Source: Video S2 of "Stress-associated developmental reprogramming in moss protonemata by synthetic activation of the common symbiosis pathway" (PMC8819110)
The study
The authors ask what the calcium-decoding proteins CCaMK and IPD3, known from root symbioses, do in Physcomitrium patens, a moss that does not host mycorrhizal fungi. They test the moss proteins biochemically, in Medicago mutants, and in moss lines with altered or deleted genes.

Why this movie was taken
To follow calcium in the nuclei of living protonemata (filaments of cells) with no experimental treatment. The cells express a calcium sensor with a nuclear localization sequence, probably NLS-MatryoshCaMP6s, of which the circularly permutated GFP channel is shown; some sensor is also in the cytosol. Colour is the Fire lookup table: brighter means more fluorescence, which in nuclei reports higher calcium. Single panel; each frame is a maximum z-stack projection from a zoom microscope with blue-light excitation. The clock is minute:second, 00:00 to 59:36; stated intervals were 15-20 s. Scale bar 100 µm.

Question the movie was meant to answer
How does the sensor signal in the nuclei behave over about an hour in untreated protonemata, and does it differ between cells?

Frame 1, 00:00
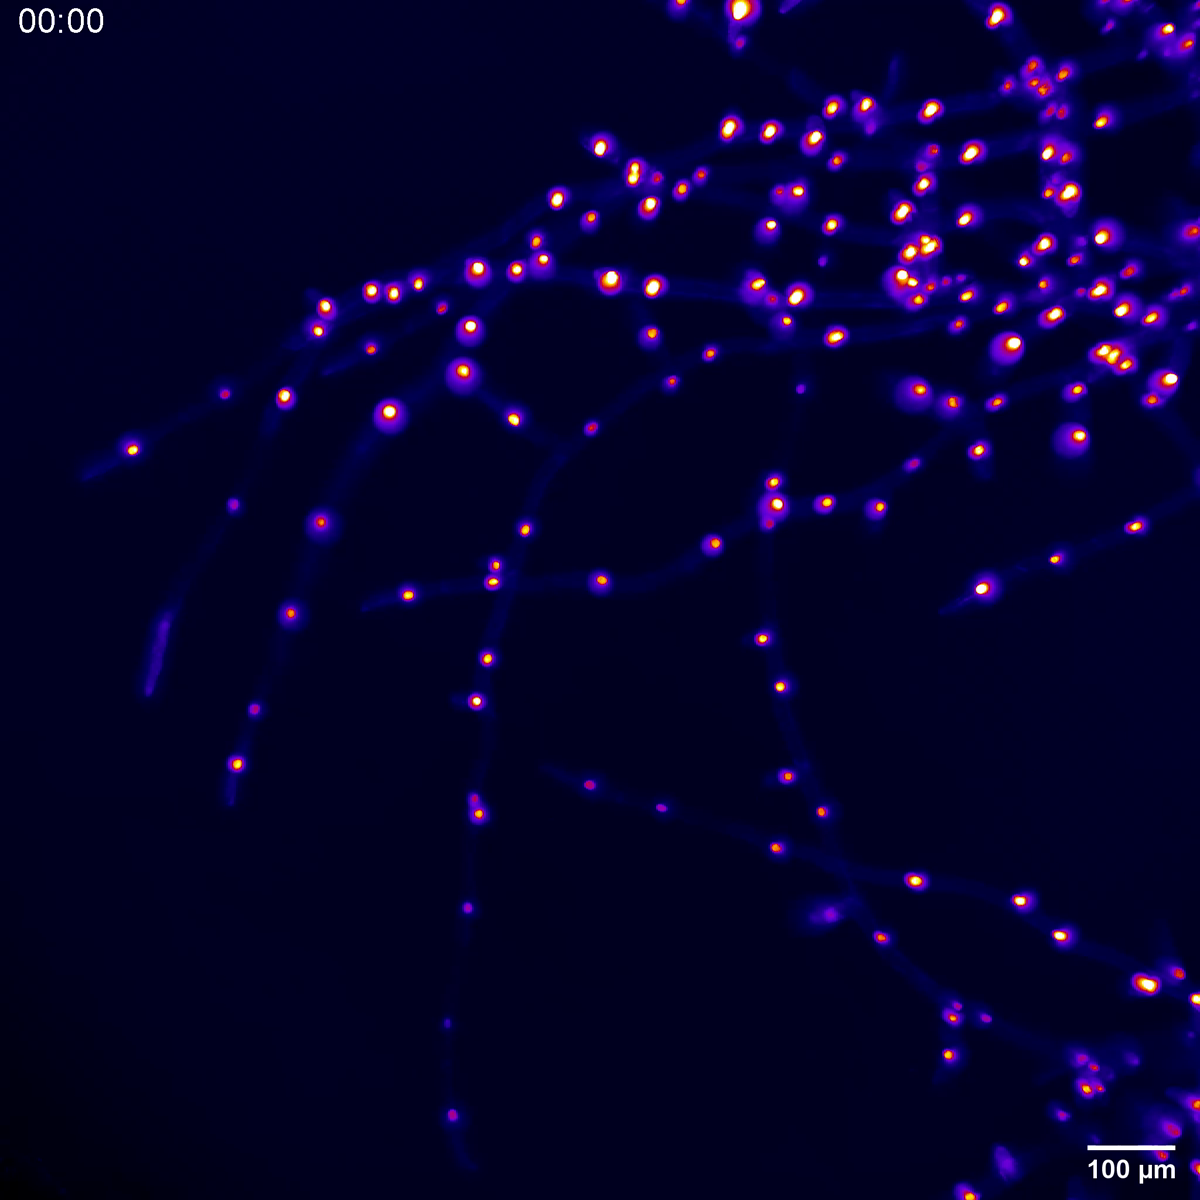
These protonemata are branching filaments of haploid cells joined end to end, each cell normally carrying one nucleus. A filament lengthens as its apical cell grows at the tip and divides, while side branches arise from cells behind it. The sensor, probably NLS-MatryoshCaMP6s, concentrates in nuclei, where calcium binding brightens its circularly permutated GFP. In legume roots, symbiotic signals make channels in the nuclear envelope release calcium in repeated spikes, which CCaMK decodes and passes on through IPD3. The film asks whether nuclei of a moss without mycorrhizal partners have calcium activity of their own when nothing is added.

At the start, nearly every cell shows a compact nuclear signal spaced along its filament, with weaker surrounding light from sensor in the cytosol. Nuclei already differ: many in the dense, older network are very bright, while several toward the outer filament ends are dim. One frame cannot say whether this reflects calcium, sensor amount or overlapping cells in the projection; changes within single nuclei will be the test. One outer apical cell has no distinct nucleus, and the sensor instead fills an elongated stretch behind its tip. It may be in mitosis, with its nuclear envelope open and the sensor released, which a re-forming pair of nuclei would support.

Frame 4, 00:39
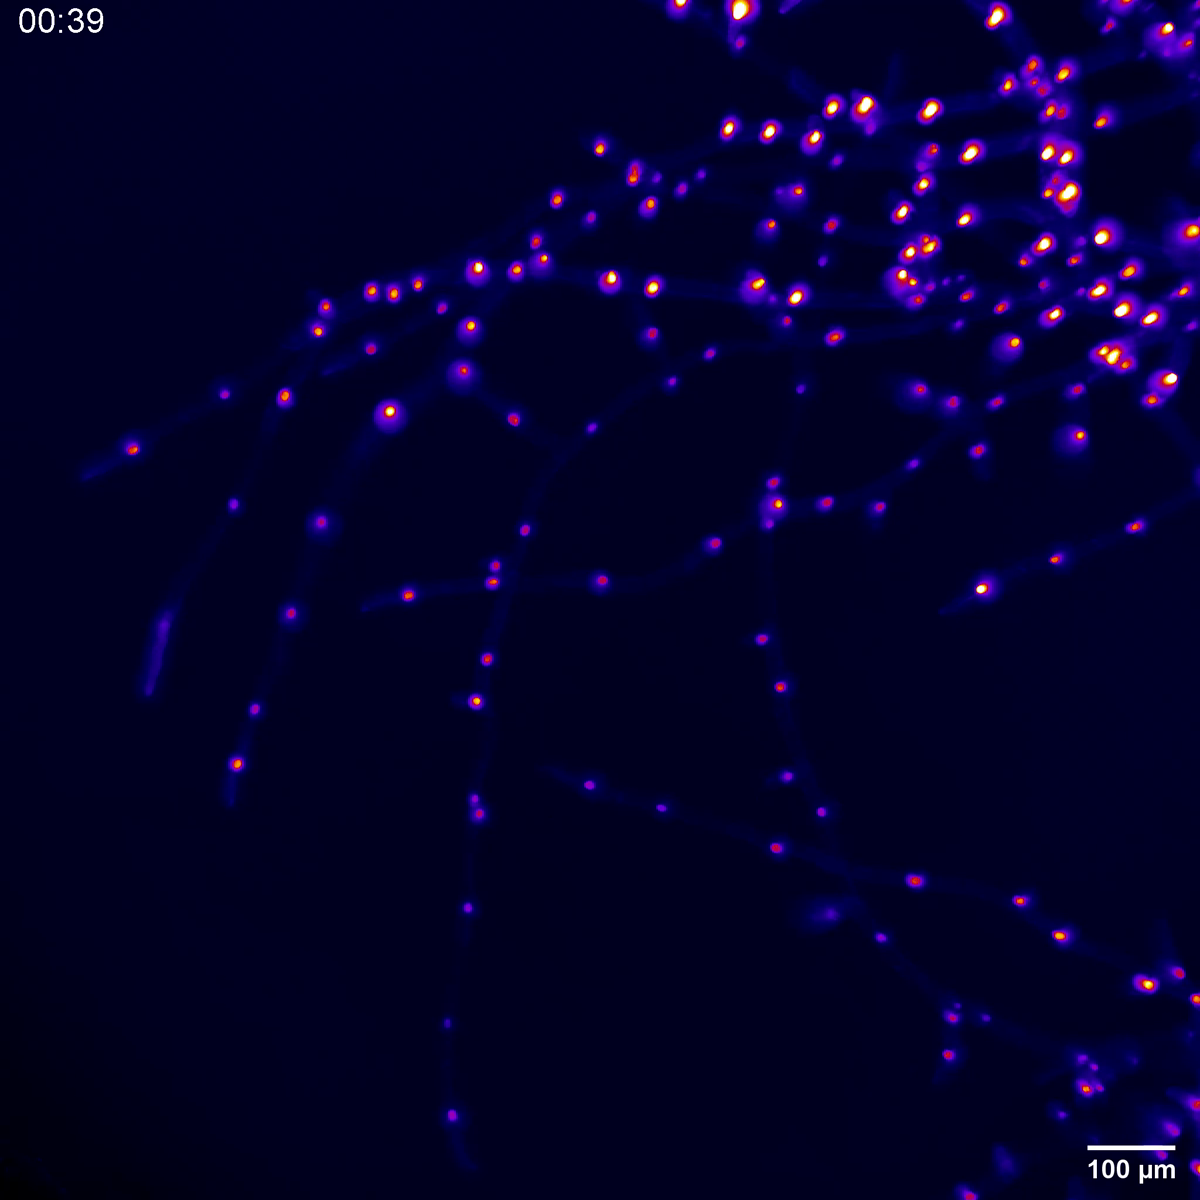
Calcium is probably falling in most of these nuclei at once. Along the outer filaments and much of the network, nuclei that began bright are clearly dimmer by 00:19 and dimmer again at 00:39, while staying compact and in place. A shared decline right at the start suggests cells recovering from a common stimulus. The blue excitation light is a candidate, since blue light is known from other work to trigger calcium transients in this moss, but handling before filming could do the same.

Bleaching of the sensor could add to the dimming but cannot be the whole story, because a minority of nuclei in the dense older network brighten over the same 39 seconds. Those cells probably have rising nuclear calcium, so neighbouring cells are not in step. Nuclei at the top of the display range could also hide a fall.

The apical cell suspected of mitosis still shows diffuse sensor and no re-formed nuclei, which leaves that idea open.

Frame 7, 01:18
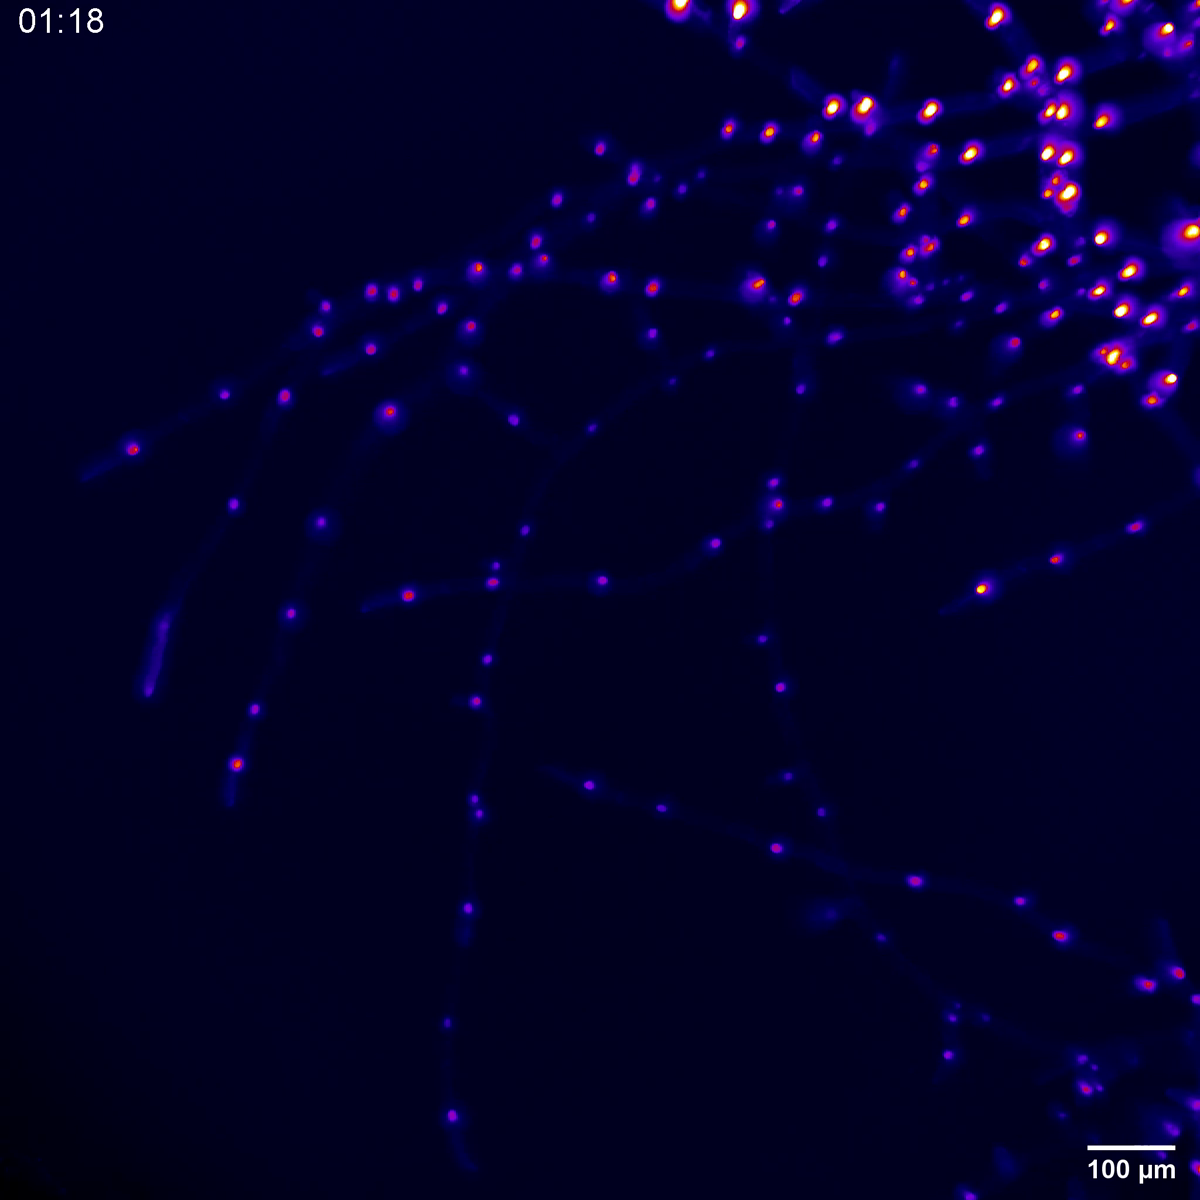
Calcium probably keeps falling in most nuclei, though each cell now follows its own course. Along the long outer filaments and the near side of the network, nuclei fade steadily through 00:58 and 01:18, as expected if pumps and exchangers are clearing calcium left by a shared earlier rise; bleaching may contribute. Several apical cells, including those of the leftmost filaments, keep brighter nuclei than many cells behind them, which could mean slower recovery, or simply more sensor.

Deeper in the dense network, some nuclei hold their signal or brighten, including a few clustered neighbours, so calcium is probably still rising there. In two cells out along thin filaments, the nucleus holds or gains slightly while the surrounding cytoplasm also brightens. If these changes last, they would suggest calcium rises spanning cytosol and nucleus in single cells, rather than purely nuclear release.

The suspected mitotic apical cell still has diffuse sensor, slightly stronger toward its tip, and no daughter nuclei.

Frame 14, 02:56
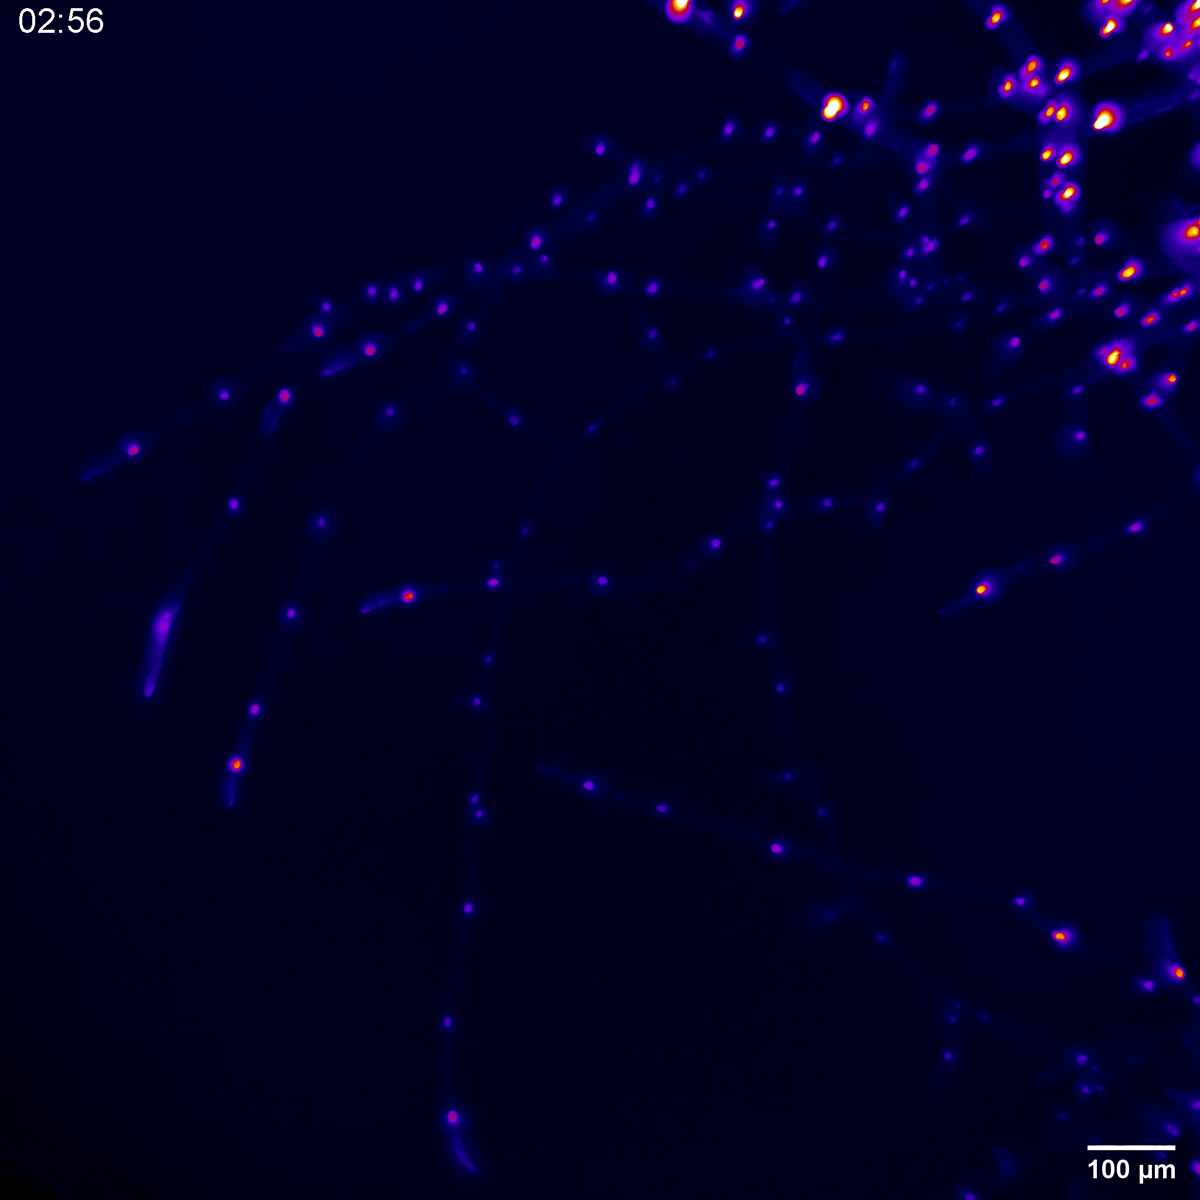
The older, dense network now joins the decline. Over these 98 seconds, most of its very bright nuclei fade progressively, so calcium is probably being cleared there too, later than in the outer filaments. That supports slow recovery from a shared early rise, with its timing varying between cells.

Individual cells break from this trend, which uniform bleaching cannot explain. In the long descending filament, the third cell from the tip completes a brief transient: its nucleus brightens by 01:38, peaks near 01:58 and is low again by 02:37. Two network nuclei brighten strongly, each with a spreading glow that probably includes cytosol. On the lower filament, an end nucleus rises as the one beside it falls. These look like calcium rises in single cells rather than a wave passed along the filament.

Several apical cells keep their nuclear signal while the cytosol toward their tips brightens, suggesting that calcium rises throughout these cells. The suspected mitotic cell also brightens, now most strongly in a wider patch at the rear of its diffuse stretch. Sensor may be regathering there, or whole-cell calcium may be rising; no paired nuclei are visible, so mitosis remains unproven.

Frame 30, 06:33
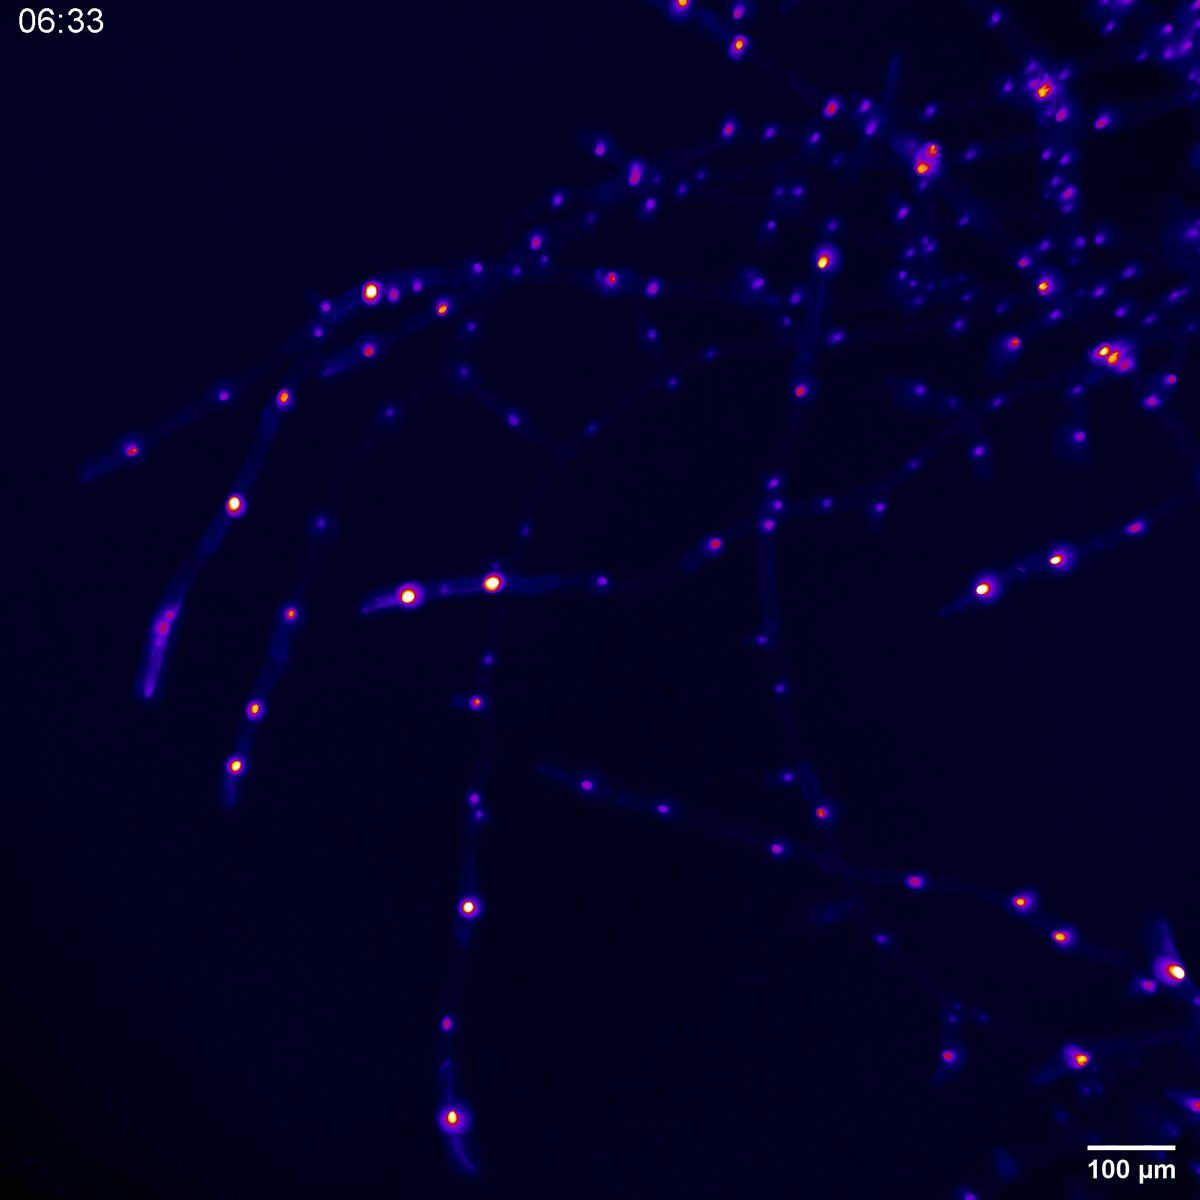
Nuclear calcium now rises and falls in transients, many starting after the shared decline. The densest network keeps dimming, as expected if calcium is still being cleared there. The apical nucleus of the short outer filament near the network surges from about 04:35, peaks near 05:14 with its cytosol bright toward the tip, then falls as the nucleus behind it becomes bright by 06:33.

Other filaments also show ordered timing. In one running down from the network, two nuclei rise by 05:14, the next toward the network by 05:53, and the one beyond by 06:33. In the long descending filament, the second cell from the tip fires near 05:34, then the cells on both sides of it by 06:33. This revises my earlier reading of isolated single-cell rises: some probably spread between neighbours, perhaps through plasmodesmata, although independent timing remains possible. The cytosol brightens too, so release is unlikely to be purely nuclear.

The suspected mitotic cell is probably finishing division. By 04:15 two small compact spots lie on either side of the broader patch, about 31 µm apart, and by 06:33 they are about 34 µm apart while the patch stays put. They are probably daughter nuclei reforming and re-importing sensor on either side of the division plane, although rising calcium also brightens them by 06:33.

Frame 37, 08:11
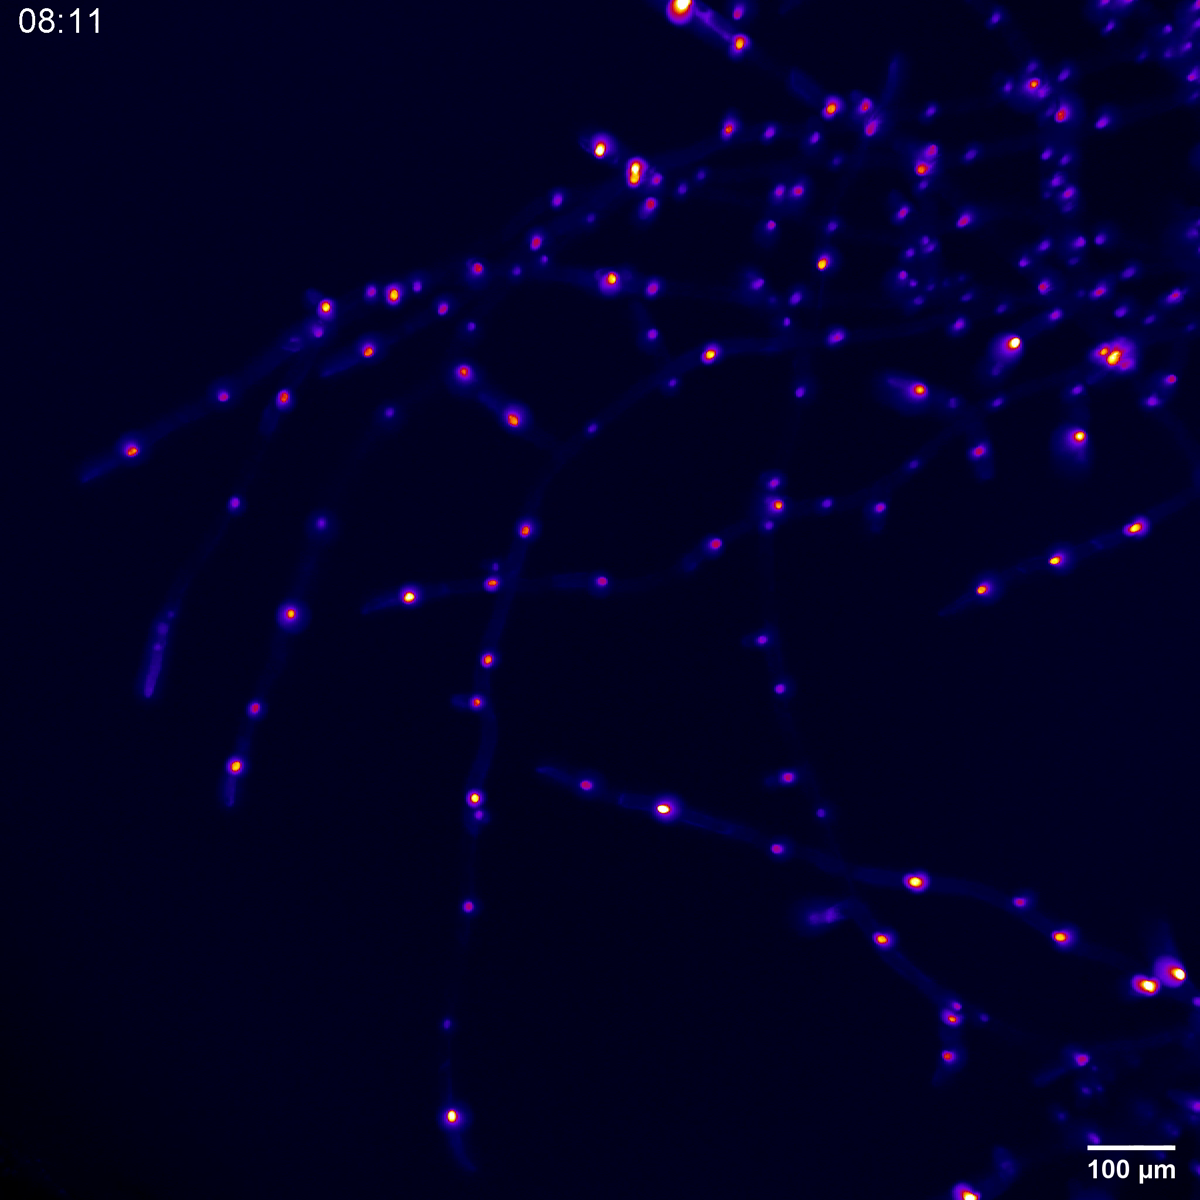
Calcium transients are now the dominant behaviour, and they come and go within about a minute or two per cell. In the long filament descending from the network, a mid-filament nucleus lights up by 07:12, peaks near 07:31 and is fading by 08:11. Cells on either side rise only as it fades, one toward the network and one toward the tip, while a nucleus further tipward loses an earlier signal. Spread in both directions from the middle cell is possible, but this order does not fit a single wave.

On the lower filament, two nuclei brighten by 07:31 while one between them stays dim, so some cells are skipped, perhaps because they are refractory or independently timed. The filament that crosses it brightens in successive cells, moving away from the crossing.

Some apical nuclei stay bright throughout, including the long filament's, so cells clear calcium at different rates. The suspected mitotic cell dims with the cell behind it, yet its two outer compact spots move apart to about 41 µm, roughly symmetrically about the fixed patch between them. Spots that separate while calcium falls are hard to explain by a calcium change, so they are very probably daughter nuclei leaving a new division plane.

